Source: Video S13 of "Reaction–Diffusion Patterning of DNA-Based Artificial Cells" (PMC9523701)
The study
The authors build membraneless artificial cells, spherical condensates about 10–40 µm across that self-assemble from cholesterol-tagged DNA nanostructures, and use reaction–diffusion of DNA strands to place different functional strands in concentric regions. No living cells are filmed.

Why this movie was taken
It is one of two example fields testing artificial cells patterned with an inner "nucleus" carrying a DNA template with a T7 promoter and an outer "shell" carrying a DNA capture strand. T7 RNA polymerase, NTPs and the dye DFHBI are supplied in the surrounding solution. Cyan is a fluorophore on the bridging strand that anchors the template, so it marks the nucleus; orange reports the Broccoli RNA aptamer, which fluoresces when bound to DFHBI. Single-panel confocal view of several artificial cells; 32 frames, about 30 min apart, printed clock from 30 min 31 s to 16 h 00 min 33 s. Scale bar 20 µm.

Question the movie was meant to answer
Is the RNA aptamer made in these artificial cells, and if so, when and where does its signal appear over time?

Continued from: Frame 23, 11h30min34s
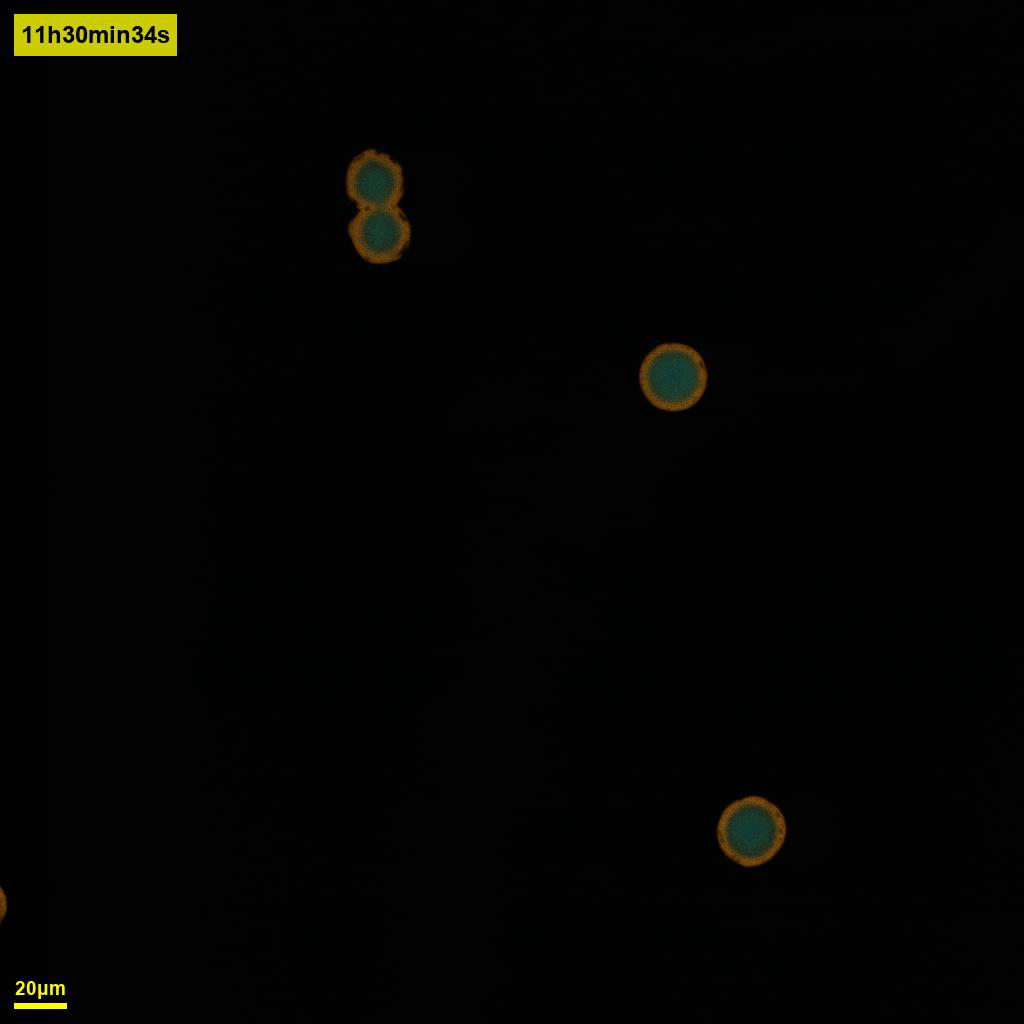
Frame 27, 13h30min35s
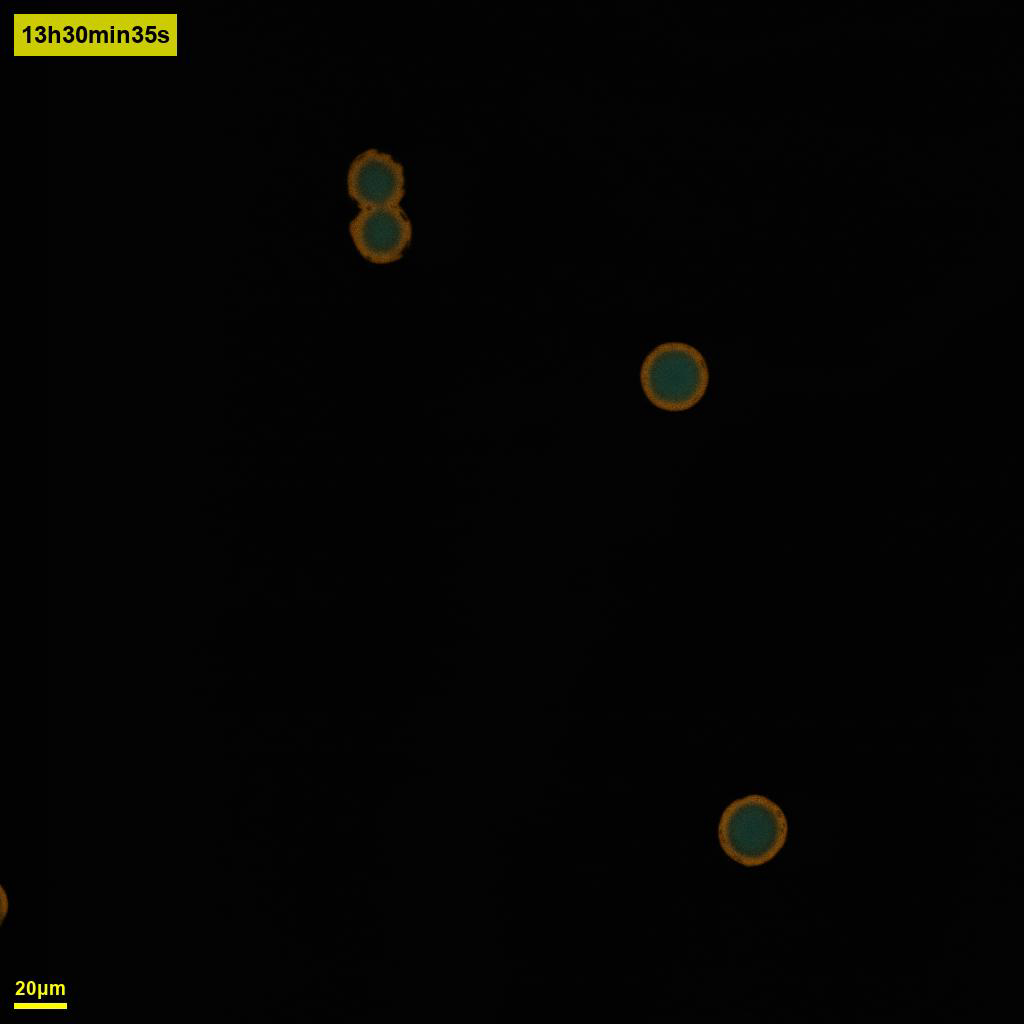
The artificial cells remain in a holding state: the shells keep their Broccoli RNA, with neither renewed accumulation nor further decline between 11.5 and 13.5 h, in the touching pair and the isolated cells alike. The modest dimming before 11 h has therefore stopped. Steady bleaching or steady RNA breakdown would have continued, so that earlier loss looks like a limited adjustment, not a slow drain. Two flat hours strengthen the case for stable capture. If the polymerase had stopped, RNA unbinding or breaking down quickly would be emptying the shells by now. Renewed synthesis balancing loss would look the same.

The bridging-strand marker again dims slightly in place, more slowly than in the first hours, and the shells gain none of it. A slowing, spatially fixed loss fits bleaching under repeated scanning, though gradual strand release into the medium remains possible. Cell diameters, the pair's ragged margins and its separate nuclei persist, so the DNA networks still show no relaxation or fusion.

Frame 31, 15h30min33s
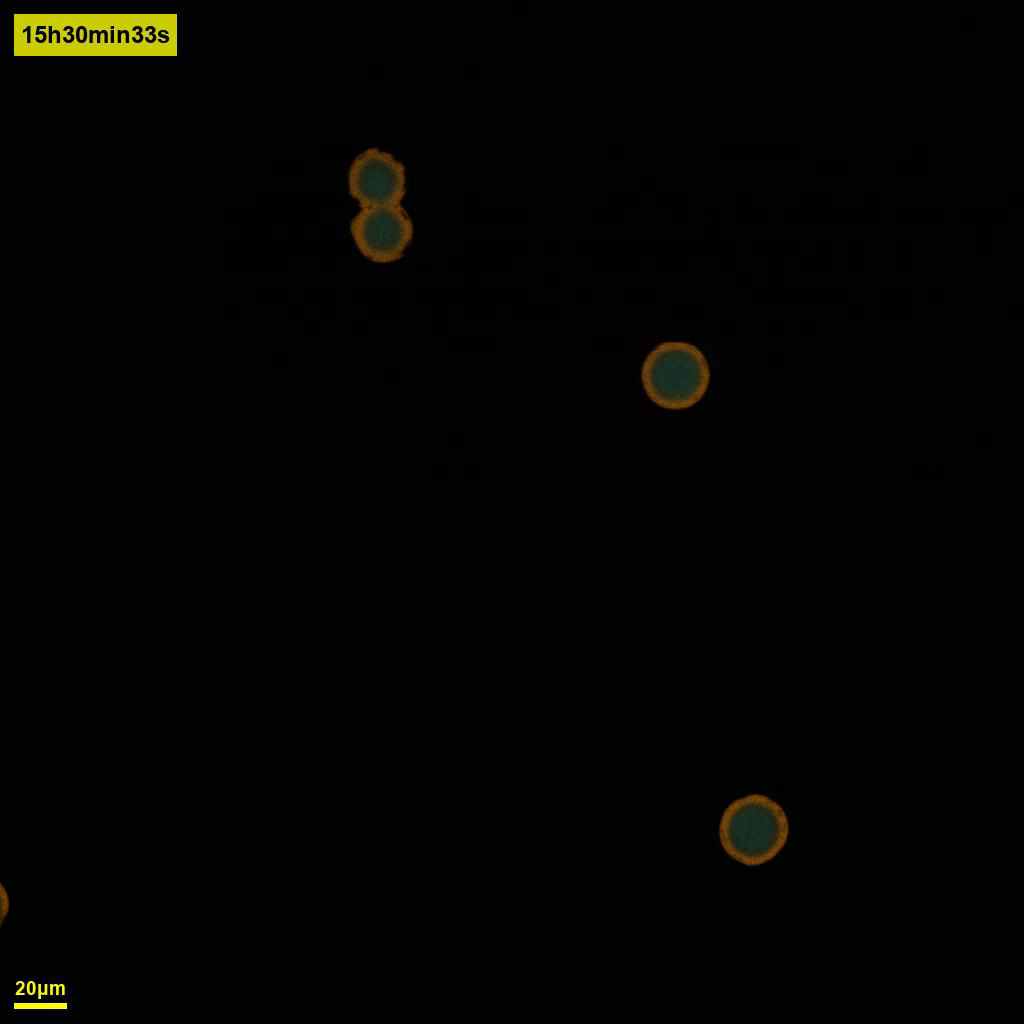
The artificial cells remain in their holding state: through 15.5 h the shells keep their Broccoli RNA with no measurable change since about 11 h. More than four flat hours fit stable base-pairing to the capture strands, although continued transcription replacing slow losses remains possible.

The bridging-strand marker is now down to about a fifth of its starting brightness but still confined to the nuclei. This helps with an earlier doubt, that a bright marker might be hiding aptamer there. With much less masking, the nuclei show only a weak aptamer signal, about a fifth to a quarter of the shell's. That signal rose with the shells and has not faded with the marker, so it is not marker light leaking into the aptamer channel. It may be RNA in transit or still on its templates, or simply light from shell above and below the focal plane. Most of the visible product clearly sits away from the marked template zone. Transcripts leaving the nucleus and being caught in the shell remain the best explanation, supported by the inside-out order in which the shells filled, though no single frame shows transit directly. Sizes, the pair's ragged margins and its separate nuclei are unchanged, so the DNA networks hold both compartments in place.

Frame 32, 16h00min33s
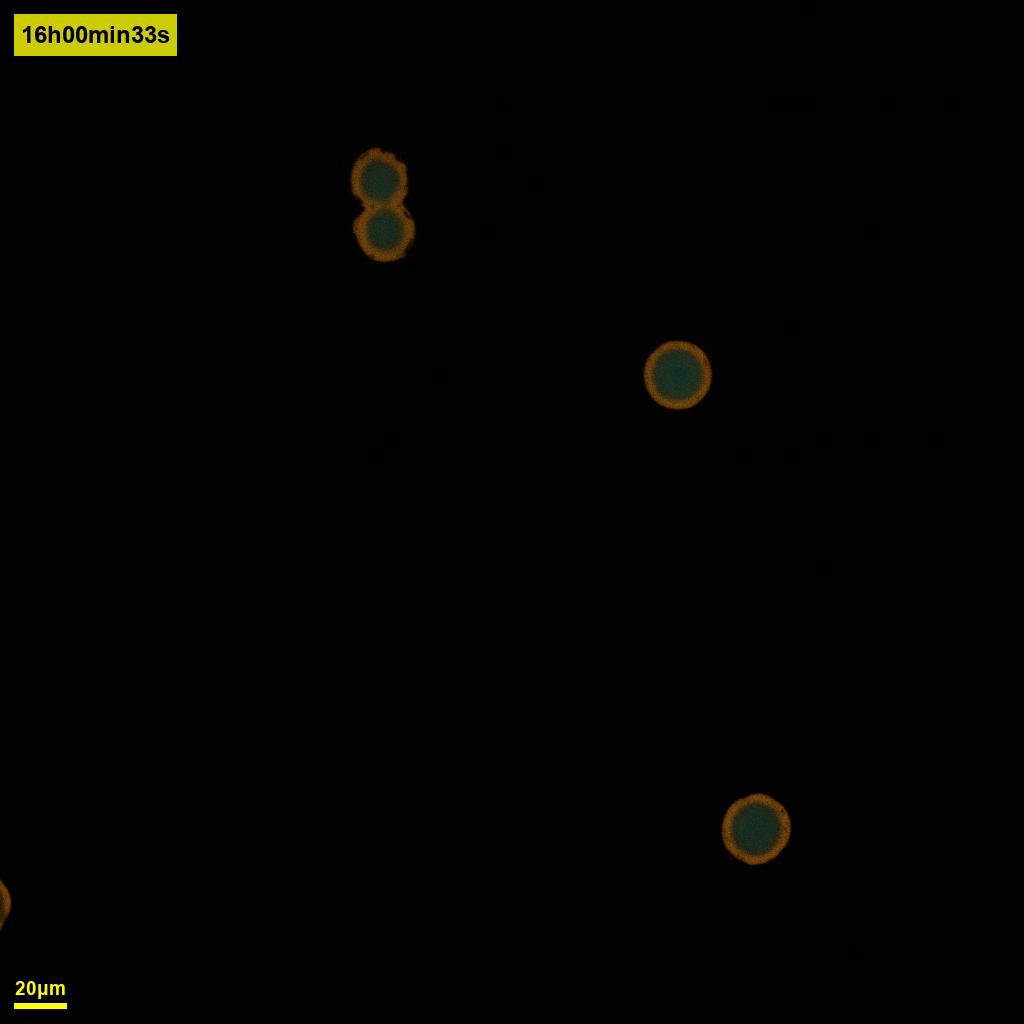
The artificial cells end the movie in the same holding state: over this last half hour the shells keep their Broccoli RNA, the faint bridging-strand marker stays in the nuclei, and neither compartment visibly changes. All the cells shift together by the same small amount, which is field drift, not movement of their own.

The aptamer is therefore made here. It becomes just detectable at about 1.5 h and clear at 2 h, fills the shell from the nuclear border outward, peaks at about 8 h, and after losing roughly a tenth by 11 h is retained to the end. Transcription from nuclear templates followed by capture in the shell best explains both this separation of template and product and the inside-out order of filling, much as a cell makes RNA in one compartment and keeps it in another. The plateau's cause remains open: full capture strands, exhausted NTPs or inactive polymerase would look alike. Adding fresh NTPs and enzyme, or comparing cells without capture strands, could separate these.

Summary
Each artificial cell is a porous DNA condensate that anchors T7 templates in its nucleus and capture strands in its shell. T7 RNA polymerase, NTPs and DFHBI enter from solution, and transcribed Broccoli RNA fluoresces once it binds the dye. Transcripts probably diffuse out of the nucleus and base-pair with shell strands; neither step is seen directly, but the shells fill in the order this predicts.

From 0.5 to 1 h the bridging-strand marker fills the nuclei and no aptamer is clearly detectable. A ring just outside the nucleus is barely visible at 1.5 h, clear at 2 h and distinct by 4 h. The signal then spreads outward, reaching the outer edge of the isolated cells by about 5–5.5 h and of the touching pair by about 7 h. All four cells peak at 7.5–8 h, dim by roughly a tenth by 11 h, and then hold to 16 h. The bridging-strand marker falls to about a fifth of its start but stays nuclear, which fits bleaching, though strand loss is possible. The touching cells' nuclei never merge, so the DNA networks keep their compartments.

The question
Yes, Broccoli signal appears in all the artificial cells in view. It is first detectable at about 1.5 h, clear by 2 h, a ring at 4 h, maximal at about 8 h, and mostly retained at 16 h. It concentrates in the shell around the marked nucleus and fills that shell from the inside outward; nuclear signal is only about a fifth to a quarter as strong.

The movie answers clearly when and where detectable aptamer accumulates, and it gives indirect evidence for where it is made. Inner shell fills well before outer shell, which fits a nuclear source and argues against RNA loading from the medium. Transit itself is not seen, and the field has no template-free or capture-free control. The 4, 5.5 and 7.5 h frames show the outward filling best, and the 0.5 h frame gives the baseline.

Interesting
First, captured RNA crosses the shell as a front. In the isolated cells, shell at the nuclear border is half-filled before 3 h and the outermost shell only after 4 h; in the pair the outer margins follow at about 5–6 h. Capture strands that fill near the source before RNA can pass further would explain this. Confidence in the order is high, in the mechanism moderate. Varying capture-strand density should change the front's speed.

Second, the touching cells fill more slowly than the isolated ones but reach nearly the same level. Their nuclei are smaller and carry little more than half the marker, so lower template load is plausible. Two isolated cells in a second field also fill late despite having as much marker, so load cannot be the whole cause. Varying template dose and cell spacing separately would test it.

Third, the isolated cells' fluorescent outline grows by about 3 µm while RNA accumulates, then stops at about 26 µm by 5–5.5 h. This looks like swelling but is probably RNA reaching existing outer shell: a cell in the second field, seen in bright field, keeps its outline near 32 µm throughout. That cell also shows inclusions in its shell at 30 min, so the pockets and ragged margins here probably predate the RNA. Bright-field imaging of this same field would settle both points.

